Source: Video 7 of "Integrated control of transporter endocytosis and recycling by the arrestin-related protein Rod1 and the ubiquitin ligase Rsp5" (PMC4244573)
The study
The authors film living Saccharomyces cerevisiae in a microfluidics chamber while changing the carbon source, and test what the arrestin-related protein Rod1 does in the trafficking of Jen1, a plasma membrane monocarboxylate (e.g. lactate) transporter.

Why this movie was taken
It follows Jen1 against two compartment markers in cells lacking Rod1 (rod1Δ); a matching movie shows wild type. Two rod1Δ strains are mixed in one field. All cells express Jen1-GFP (green, left panel). The middle panel (red) shows Sec7-mCherry, a trans-Golgi network marker, in cells given a white asterisk on the first image only, and Vps17-mCherry, an endosomal marker (Retromer component), in the others. Right panel: merge. Cells were grown in lactate (LAC, clock 00:00), then given glucose (+GLC) and filmed to 45:00 (minutes). 91 frames, so about 30 s apart (inferred). Spinning-disk confocal, denoised; no scale bar.

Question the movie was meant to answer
In cells without Rod1, where is Jen1-GFP over time after glucose addition, and how does its position relate to each red marker?

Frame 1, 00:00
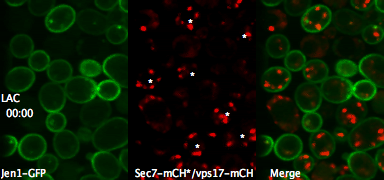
Yeast growing on lactate import it through Jen1, a proton-coupled monocarboxylate transporter, and here most cells hold Jen1-GFP at the plasma membrane, seen as a continuous rim around a dim interior. In wild-type cells, other work shows that glucose makes Jen1 dispensable: its gene is repressed, and the arrestin-related adaptor Rod1 becomes active and helps the ubiquitin ligase Rsp5 tag the transporter, which is internalised and sent to the vacuole for degradation. These cells lack Rod1, so the coming glucose pulse asks which of those steps fail: leaving the surface, or sorting afterwards.

The two markers separate possible stops. Sec7, an Arf exchange factor, marks trans-Golgi cisternae, which in yeast are scattered and appear as several bright spots in the asterisked cells. Vps17, a retromer sorting nexin, marks endosomes, generally fainter here in the unmarked cells.

Before glucose, little Jen1 is internal. A few cells have a faint Jen1 spot or patch, in one small unmarked cell overlapping weak Vps17 signal; this could be newly made or recycling transporter. Most Sec7 spots carry no obvious Jen1. Jen1 levels vary between cells, and one cell glows throughout, possibly because it is unhealthy or cut near its surface.

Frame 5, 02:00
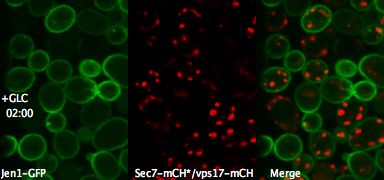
Two minutes into glucose, the rod1Δ cells still keep most of their Jen1 at the plasma membrane: the rims remain continuous and about as bright as in lactate. Any uptake so far is small. The asterisked cell at the top now shows a few faint internal Jen1 dots, and a small unmarked cell has a peripheral Jen1 spot partly overlapping Vps17. Similar spots existed before glucose and come and go, so neither is yet clear evidence of a glucose response.

The trans-Golgi, in contrast, is visibly dynamic. Sec7 spots change number, size and position from one half-minute to the next. This fits cisternae drifting through the focal plane and, as known from other yeast work, Sec7 compartments appearing and disappearing with a lifetime of a few minutes as they mature (PMC6703704). A brief overlap with Jen1 would therefore mean little; repeated overlap across cells would be more convincing. Most Sec7 spots still carry no obvious Jen1.

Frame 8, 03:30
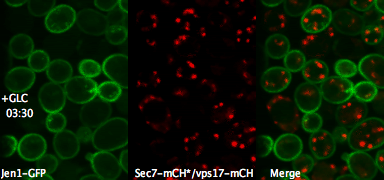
Three and a half minutes into glucose, the rod1Δ cells still hold most of their Jen1 at the plasma membrane, with rims that remain continuous and have not dimmed. Small amounts of Jen1 do appear inside, but briefly. In the small asterisked cell near the top, a bright Jen1 dot stands apart from the Sec7 spots at 02:30 and has faded by 03:00. A similar dot was there at 00:00 and 01:00, so it is probably an endosome moving in and out of focus and not a response to glucose. The Jen1 spot in the small unmarked cell has also faded, so neither shows sustained build-up.

Sec7 spots rearrange almost completely between half-minutes. The fainter curved structures in an unmarked cell to the left, by contrast, hardly move, but that cell has almost no visible Jen1. It may be inactive or its signal partly autofluorescent, so it is a poor guide to how endosomes behave in its neighbours. Where Jen1-rich unmarked cells show marker, it is weak, and lasting overlap with Jen1 will have to be judged there.

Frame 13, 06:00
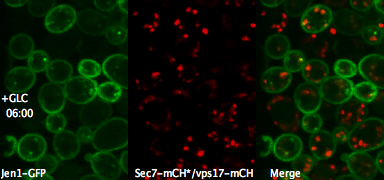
The rod1Δ cells now begin to accumulate Jen1 internally, suggesting that glucose-triggered uptake can start without Rod1. From about 04:30, Jen1 dots appear in several cells at once and recur in successive images, unlike the earlier isolated flashes. The plasma membrane rims stay continuous with no obvious dimming, so only a small fraction has moved. Another adaptor may recruit Rsp5 here, or uptake may be constitutive with less return to the surface; residual newly made Jen1 is also possible.

Some dots coincide with Vps17: by 06:00, Jen1 overlaps the weak marker signal in a small cell at the upper left and in the round cell at the lower left, suggesting arrival at endosomes. In the small Sec7-like cell near the top, the bright Jen1 dot stays largely apart from the trans-Golgi spots. The large asterisked cell shows some partial Sec7 overlap, but its cisternae still rearrange too quickly to establish lasting residence.

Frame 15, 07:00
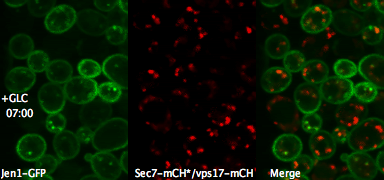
The rod1Δ cells keep adding Jen1 to internal compartments, strengthening the case for slow uptake without Rod1. Two small, presumably Vps17-marked cells gain bright Jen1 dots by 06:30 that remain at 07:00: one beside the large central cell, the other lower in the field. The round lower-left cell keeps its Jen1 dot in all three images, still overlapping weak Vps17. Such persistence fits endosomes collecting transporter faster than they pass it on or recycle it. Most Jen1 nevertheless stays on the plasma membrane, with continuous rims.

Cells differ, though: the upper-left small cell's bright dot has faded, through movement out of focus or onward transport. In the small Sec7-like cell near the top, a single bright dot gives way to several dimmer ones, some now beside or touching a large Sec7 spot. Jen1 might be reaching the trans-Golgi there, but one contact between moving structures cannot show it. No vacuolar delivery is evident yet.

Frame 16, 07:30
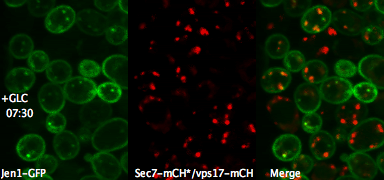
Jen1 keeps cycling through internal compartments in these rod1Δ cells, and the plasma membrane is starting to lose some. The surface pool still dominates, but the rims of the large asterisked cell at the top and the asterisked cell at the left are roughly 15% dimmer than at 03:00, while the nearly dot-free cell below and left of the central one keeps its rim, which argues against bleaching. The clearest endosomal case is the round lower-left cell, whose Jen1 dot is now brighter and still overlaps Vps17, as expected if the endosome is gaining transporter, although better focus would look similar. Elsewhere dots fade or regroup: the small cell lower in the field goes from several dots to one dominant one.

The large asterisked cell now has several distinct Jen1 dots, most coinciding at least partly with Sec7 spots, and the asterisked cell at the left shows the same on its Sec7 spots. Repeated overlap in two cells, although the cisternae rearrange every half-minute, makes some Jen1 at the trans-Golgi likely. It could be internalised transporter returning by this route or residual newly made Jen1; position alone cannot tell.

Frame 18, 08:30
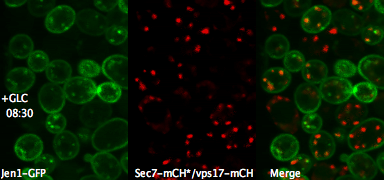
The rod1Δ cells spread internal Jen1 across more compartments but keep most of it at the plasma membrane, with rims still continuous. Dots appear by 08:00 in the small cell beside the round lower-left one and persist at 08:30; there they lie apart from the bright marker spot. In the small cell lower in the field, one dominant dot dims and then gives way to several bright ones.

The round lower-left cell goes the other way: its bright Vps17-associated dot becomes several, then only faint dots. Its earlier brightening was therefore not steady filling; the endosome may have moved out of focus, divided or passed its cargo on.

Trans-Golgi overlap is now common. In the large asterisked cell and the one at the left, most Jen1 dots sit on Sec7 spots at both 08:00 and 08:30, and in the small asterisked cell near the top Jen1 overlaps Sec7 at 08:00, with one bright dot beside the cisternae by 08:30. Since cisternae again rearrange within half a minute, overlap in this many cells is unlikely to be chance contact and fits Jen1 passing through the trans-Golgi.

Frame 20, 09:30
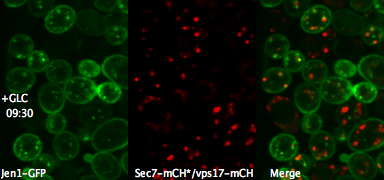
The rod1Δ cells now carry internal Jen1 in more places at once, and the plasma membrane, still its main location and still continuous, is paying for it: rims of the dot-forming cells are about a fifth dimmer than at 03:00. The round lower-left cell regains several Jen1 dots at 09:00, some overlapping weak Vps17, and by 09:30 they are bright but mostly free of obvious marker. Its dimming at 08:30 was therefore probably movement out of focus and not lasting clearance. The large central cell and the dim unmarked cell at the upper left, both nearly empty before, also fill with separate dots. The small upper-left cell brightens again, with one dot coinciding with marker, probably Vps17. In contrast, the small cell lower in the field loses its bright dots by 09:00 and stays dim.

In the large asterisked cell at the top, Jen1 again partly overlaps Sec7 at 09:00. By 09:30 it has more dots, some on Sec7 spots and others apart, and the asterisked cell at the left keeps its Sec7-associated dots. Some Jen1 very probably reaches the trans-Golgi, though its direction of travel remains unknown.

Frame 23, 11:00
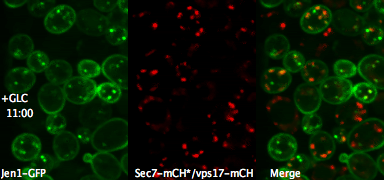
The rod1Δ cells keep feeding Jen1 into internal compartments, while the plasma membrane still holds most of it, with continuous rims. The bright-rimmed cell beside the large central cell, which already had dots, shows three bright ones at 11:00 overlapping weak, presumably Vps17, signal, which fits endosomal arrival. The marker is probably real and not spill-over, because equally bright plasma membrane shows none. The dim unmarked cell at the upper left keeps several dots throughout, and the small cell lower in the field, dim at 09:30, regains several bright dots by 11:00, so its earlier loss was not lasting clearance.

Trans-Golgi overlap remains widespread across the asterisked cells. In the large one several Jen1 dots coincide with Sec7 at 10:30, the one at the left shows the same at 10:00 and 10:30, and the one above the central cell has begun to, despite rapid rearrangement of its cisternae. Some Jen1 therefore probably passes through the trans-Golgi, perhaps during recycling, though newly made transporter remains possible. In the small asterisked cell near the top, however, the two brightest dots at 11:00 lie apart from Sec7, probably in endosomes, which are unlabelled in that strain.

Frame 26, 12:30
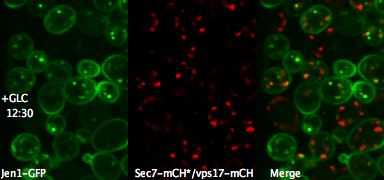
The rod1Δ cells have now moved a clear share of Jen1 inward. In the dot-forming cells the rims, though continuous and still holding most of the transporter, are about a quarter dimmer than at 03:00, while their whole-cell signal has barely changed and the nearly dot-free cell below and left of the central one keeps its rim. That pattern is redistribution, with little loss so far. The large central cell's distinct Jen1 dots are brighter at 12:00 and 12:30, most coinciding with weak, presumably Vps17, signal, another likely case of endosomal residence. In its bright-rimmed neighbour and the small cell below, several dots give way to one dominant dot by 12:30. Endosome fusion could do this, but so could companions leaving focus, and the small cell has regrouped this way before.

Trans-Golgi overlap is changeable. In the large asterisked cell, the many Sec7-associated dots thin out by 11:30; one bright dot meets Sec7 at 12:00 but sits mostly apart at 12:30. Passage through cisternae that keep rearranging fits better than stable residence. Vacuolar interiors, judged only as dim centres, show no obvious filling with Jen1-GFP.

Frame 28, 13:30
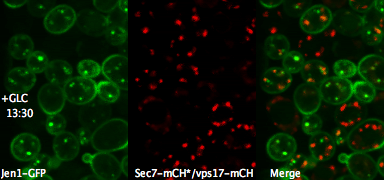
The rod1Δ cells are near the peak of their internal Jen1 load: larger cells hold about two distinct dots each in the focal plane, up from almost none at the start, and the rims of dot-forming cells stay continuous but dimmer than before. The large central cell keeps several Jen1 dots at 13:00 and 13:30, some still on weak, presumably Vps17, signal, so endosomal residence there outlasts most Sec7 contacts. Its bright-rimmed neighbour likewise keeps its dominant dot on weak marker through 13:30, smaller but still bright. The small upper-left cell has one dominant dot at 13:00 and 13:30, now without clear marker overlap.

In the asterisked cell above the large central one, overlap with the trans-Golgi becomes striking, with Jen1 dots on bright Sec7 spots by 13:30. The large asterisked cell and the one at the left also show partial overlap. Seen across several cells with rapidly rearranging cisternae, this strengthens the case for Jen1 passing through the trans-Golgi, possibly while recycling, although newly made transporter would look the same.

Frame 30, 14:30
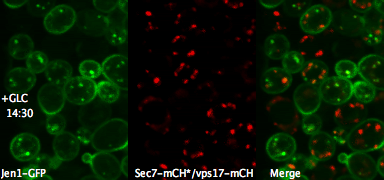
The rod1Δ cells continue to hold Jen1 in endosome-like compartments, supplied by a plasma membrane whose rims are continuous but, in the dot-forming cells, clearly dimmer than early in glucose. The large central cell keeps several Jen1 dots throughout, and by 14:30 some again coincide with weak, presumably Vps17, signal. Its large neighbour at the right also has dots partly overlapping weak marker, adding a probable case of endosomal residence. The round lower-left cell keeps one bright dot among fainter ones, but without clear marker overlap.

Other compartments change within a minute. The upper-left small cell's dominant dot persists at 14:00, then becomes a dimmer, elongated patch, perhaps through division, clustering or drift out of focus.

Trans-Golgi overlap fades in the large asterisked cell as its Sec7-associated Jen1 dots weaken, while the asterisked cell at the left has Jen1 on one large Sec7 spot at 14:30. This again fits transient passage through the trans-Golgi, with no clear vacuolar filling.

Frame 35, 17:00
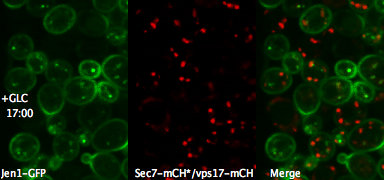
The rod1Δ cells keep Jen1 in endosome-like and trans-Golgi compartments, while their rims stay continuous; in the dot-forming cells those rims are now about 30% dimmer than at 03:00, in the nearly dot-free cell much less so, so most of that fall is Jen1 leaving the surface. The large central cell holds separate Jen1 dots until about 15:30. By 16:30 they give way to a looser cluster on weak, presumably Vps17, signal, still there at 17:00. Endosomes may be clustering or tilting into the focal plane, but the cargo and marker stay together. The large cell at the right also keeps partial overlap. In the round lower-left cell, one dominant dot becomes several, which are dimmer by 17:00, while its bright-rimmed counterpart beside the central cell again has a single bright dot.

Trans-Golgi contact stays brief. In the large asterisked cell, Jen1 meets Sec7 around 15:30–16:00, then weakens; the asterisked cell above the central one shows partial overlap at 15:30 and 17:00. This fits repeated passage, possibly recycling, though direction remains unresolved. No vacuolar filling is apparent.

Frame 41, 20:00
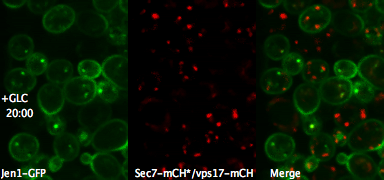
The rod1Δ cells have passed the peak of internal Jen1. Larger cells hold fewer dots than at 10:00–15:00, most clearly the large asterisked cell at the top, and none shows vacuolar filling, while all keep continuous, though dimmer, rims. The large central cell gives the steadiest evidence for endosomal residence: its Jen1 cluster stays with weak, presumably Vps17, signal throughout. In the small cell below it, several dots at 18:00 regroup repeatedly, and by 20:00 one bright dot coincides with marker, suggesting an endosome gathering cargo. The lower small cell beside the central one also keeps a bright dot, but without clear marker, while its bright-rimmed neighbour loses its dominant dot.

Trans-Golgi contact is becoming rarer. Jen1 partly overlaps Sec7 in the large asterisked cell around 18:00, and in the small asterisked cell near the top it goes from a dot apart from Sec7 to overlap at 19:00, but the strong overlap of 06:00–16:00 has weakened. Sec7 spots also regroup within half-minutes in a cell with almost no visible Jen1, so this cisternal turnover probably does not depend on Jen1 load.

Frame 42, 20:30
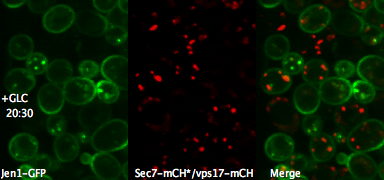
The rod1Δ cells show no net shift of Jen1 in this half-minute; the transporter stays mainly at the plasma membrane while its internal compartments regroup. The bright-rimmed cell beside the central one turns into a smaller, hazy disc as the rim of its lower neighbour sharpens, which fits a change in focal plane better than sudden uptake, so changes in dot number need caution.

The large central cell keeps its Jen1 cluster, dimmer and looser, beside or on weak, presumably Vps17, signal. The upper-left small cell goes from one bright dot to three, one faintly overlapping marker. The small cell below the central one does the reverse: its single marker-associated dot becomes several dim ones, so the cargo gathering suggested at 20:00 did not last at this focus.

Sec7 cisternae again rearrange. In the Sec7-like cell at the left, a large spot appears with at most weak Jen1, while a fainter Jen1 dot sits beside another; in the small one near the top, a Jen1 dot overlaps Sec7. Trans-Golgi contact remains brief and partial.

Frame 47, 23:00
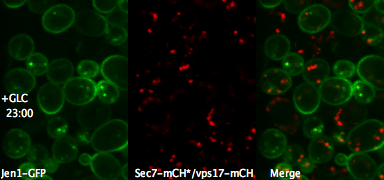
The rod1Δ cells keep most of their Jen1 at the plasma membrane, where rims stay continuous, and the smaller internal pool keeps regrouping. The small cell below the central one changes most: scattered dots become a bright cluster from 22:00 that persists at 23:00 without obvious marker overlap. Endosomes may be gathering there, but cargo accumulation and clustering look alike. The lower small cell beside the central one loses distinct dots at 21:00, then regains bright ones from 21:30, too quickly to require new uptake. In the unmarked cell at the upper left, which had several dots around 10:00–14:00, Jen1 now appears only briefly, on weak, presumably Vps17, signal at 22:00–22:30.

Sec7 cisternae rearrange again, forming short rows by 23:00, including in the nearly Jen1-free cell. Jen1 overlaps Sec7 in the large asterisked cell at 22:30, then its clearest dot lies mostly apart, consistent with brief passage; such meetings are now the exception. Vacuolar filling is still not evident. The round lower-left cell has shifted, so its dimmer rim and dots cannot be read as Jen1 loss.

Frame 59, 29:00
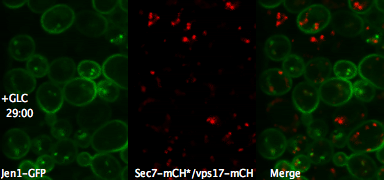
The rod1Δ cells still hold most of their Jen1 at the plasma membrane nearly half an hour into glucose, with continuous rims, while internal dots thin out in the larger cells and no vacuole fills. The cell below and left of the central one is an exception: it now has small Jen1 dots on weak, presumably Vps17, signal, seen at 24:00 and again at 28:00–29:00, suggesting slow endosomal entry in a cell that had shown little. It also seems to be budding. A small Jen1-bearing outgrowth appears beneath its bright lower tip by about 27:00, so growth continues in glucose. In the lower small cell beside the central one, several dots become one dominant dot at 27:00, then a hazy cluster, while the cluster in the small cell below dims.

Trans-Golgi overlap is now weak in most asterisked cells. In the small one near the top, Jen1 overlaps Sec7 at 25:00 and lies mostly beside it at 27:00.

In the nearly Jen1-free cell, Sec7 spots form a clump that keeps its place from 25:00 to 29:00 while its shape changes. Individual cisternae turn over, but their grouping can therefore last minutes, perhaps at a growth site.

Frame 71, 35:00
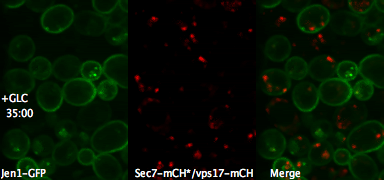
The rod1Δ cells are losing internal Jen1 in most larger cells while their rims stay continuous at 35:00. The large central cell, which held a Vps17-associated cluster for many minutes, now has almost no bright dots, and the large asterisked cell at the top keeps only faint ones. No vacuolar filling accompanies this, so return to the surface is plausible, although it is not seen directly and the rims do not brighten. The cell below and left of the central one also loses its weakly Vps17-associated dots, leaving one at 33:00 and almost none by 35:00. Its bud shows a clear Jen1 rim at 30:30–32:00, then blurs as the focus shifts around 33:00, so single-cell changes at that moment need caution. Small cells differ: the bright-rimmed cell beside the central one goes from one bright Jen1 dot at 34:00 to several at 35:00, without obvious marker.

In the nearly Jen1-free cell, the Sec7 clump splits and regroups from 31:00 to 34:00, then becomes a faint curved group by 35:00. Its cisternae have dispersed or left focus, so the grouping was not fixed.

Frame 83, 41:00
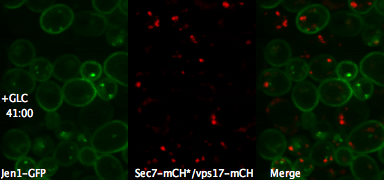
The rod1Δ cells still keep most of their Jen1 at the plasma membrane after 41 minutes, with continuous rims, and the larger cells now have largely clear interiors, whereas the small cells keep bright dots. The bright-rimmed cell beside the central one gathers its Jen1 dots into a short cluster at 36:00, turns hazy at 38:00, and has one bright dot at 40:00–41:00. Its lower neighbour shows bright dots at 37:00 and again at 41:00, but only haze between. Loss and return this fast fit endosomes moving through focus better than repeated delivery.

The unmarked cell at the upper left shows a Jen1 dot at 37:00–39:00, on clear, presumably Vps17, signal by 39:00 and fading by 40:00, again suggesting that endosomes receive some Jen1 without Rod1. Clear vacuolar filling remains absent.

In the nearly Jen1-free cell, the Sec7 clump re-forms in nearly the same place at 36:00, spreads by 38:00 and tightens again by 41:00. Its dispersal at 35:00 was therefore temporary, and the site seems favoured although its cisternae rearrange.

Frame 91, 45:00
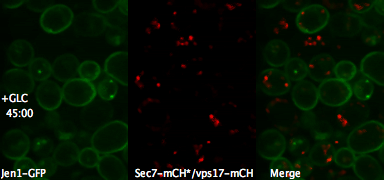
The rod1Δ cells end 45 minutes in glucose with Jen1 again mainly at the plasma membrane, in continuous rims around largely clear interiors, and no clear vacuolar filling. Bright dots persist chiefly in small cells. The bright-rimmed cell beside the central one loses its bright dot by 43:00, but its lower neighbour shows two dots from 43:00 to 45:00, and the upper-left small cell holds a single dot from 43:30, on weak marker at 44:00. The unmarked cell at the upper left again shows Jen1 on weak, presumably Vps17, signal at 42:30–43:30, then fades, supporting occasional endosomal arrival.

In the nearly Jen1-free cell, Sec7 spots spread, shrink to one or two and regroup at the same site.

Overall, a wave of Jen1 entered after 04:30, peaked around 10:00–15:00 and then faded from the larger cells. Rod1 seems dispensable for this entry but needed for efficient removal from the surface and delivery to the vacuole. Return to the surface, perhaps through the trans-Golgi, would explain the clearing, but the movie cannot show the direction of traffic, and rims also dim late on, at least partly by bleaching or growth.

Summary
Yeast on lactate import it through Jen1. In wild-type cells, glucose triggers Rod1/Rsp5-dependent Jen1 ubiquitylation and vacuolar degradation (other work); in the matching wild-type movie the rims are largely gone by about 15 min. In these rod1Δ cells, Jen1 starts in continuous plasma membrane rims with little inside. From about 04:30 after glucose addition, internal dots appear in many cells, so uptake can start without Rod1, although residual newly made Jen1 could contribute. Another adaptor, Bul1, acts redundantly with Rod1 on Jen1 (PMC6387238) and may drive it.

The internal pool rises and falls as a wave. Larger cells average almost no dots at first, about two in focus at 09:00–15:00, and very few by 45:00. As the dots appear, rims of the clearest dot-forming cells dim by about a quarter by 13:00 while their total signal and the rim of a nearly dot-free neighbour barely change, so Jen1 has moved inward. Later the interiors clear and the rims persist. All signals then fade, the nearly dot-free cell included, so bleaching or dilution by growth contributes. No vacuolar filling is evident. A transient internal pool that largely returns to the surface fits best, but return was not seen directly. The cell that initially glowed throughout later shows a clean rim, so it was probably sectioned near its surface.

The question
The movie answers this partly. Location over time is clear: Jen1 is at the membrane at 00:00, at the membrane plus internal dots around 07:30–15:00, and again mostly at the membrane at 45:00. In asterisked cells, Jen1 overlaps Sec7 well above chance from about 05:00 to 16:00, most strongly at 06:00–12:00, and hardly at all after about 26:00, so some Jen1 very probably passes through the trans-Golgi. In unmarked cells, overlap with weak Vps17 builds later, strongest around 10:00–20:00 (central and lower-left cells), which suggests endosomes. Other yeast work places early sorting of endocytic cargo within the trans-Golgi network, with onward routes to endosomes or the surface (PMC10361720); this order would fit, but the two markers are in different cells. Vps17 is faint in most Jen1-rich cells, many dimmer dots match neither marker, and compartments move through focus, so the route's direction is not established.

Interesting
1. A bud on the lower-right cell, already present but small at 00:00, roughly doubles in diameter between 07:30 and 45:00 and carries a Jen1 rim; a second bud seems to emerge below the cell left of the central one from about 27:00. Recycled or residual new Jen1 may still be delivered to growing membrane in glucose. I am fairly sure of the first bud's rim, unsure of its source. Photoconverting old Jen1 before glucose, or blocking synthesis, would separate these.

2. In the nearly Jen1-free asterisked cell, Sec7 spots form a ring at 13:30 but from about 25:00 repeatedly cluster at one site, most tightly at 45:00. Cisternae may gather toward a growth site. The clustering is clear, its cause speculative. Z-stacks with a polarity marker, with and without actin disruption, would test it.

3. Bright, recurring Jen1 dots favour the small cells, some keeping them at 45:00 after larger cells clear; a small rod1Δ cell in another movie of the study does the same. Young cells may sort Jen1 more slowly, or a focal slice may capture more of their endosomes. My confidence in the pattern is moderate, in the cause low. Whole-cell volumes plus bud-scar staining, across many cells, would test this.

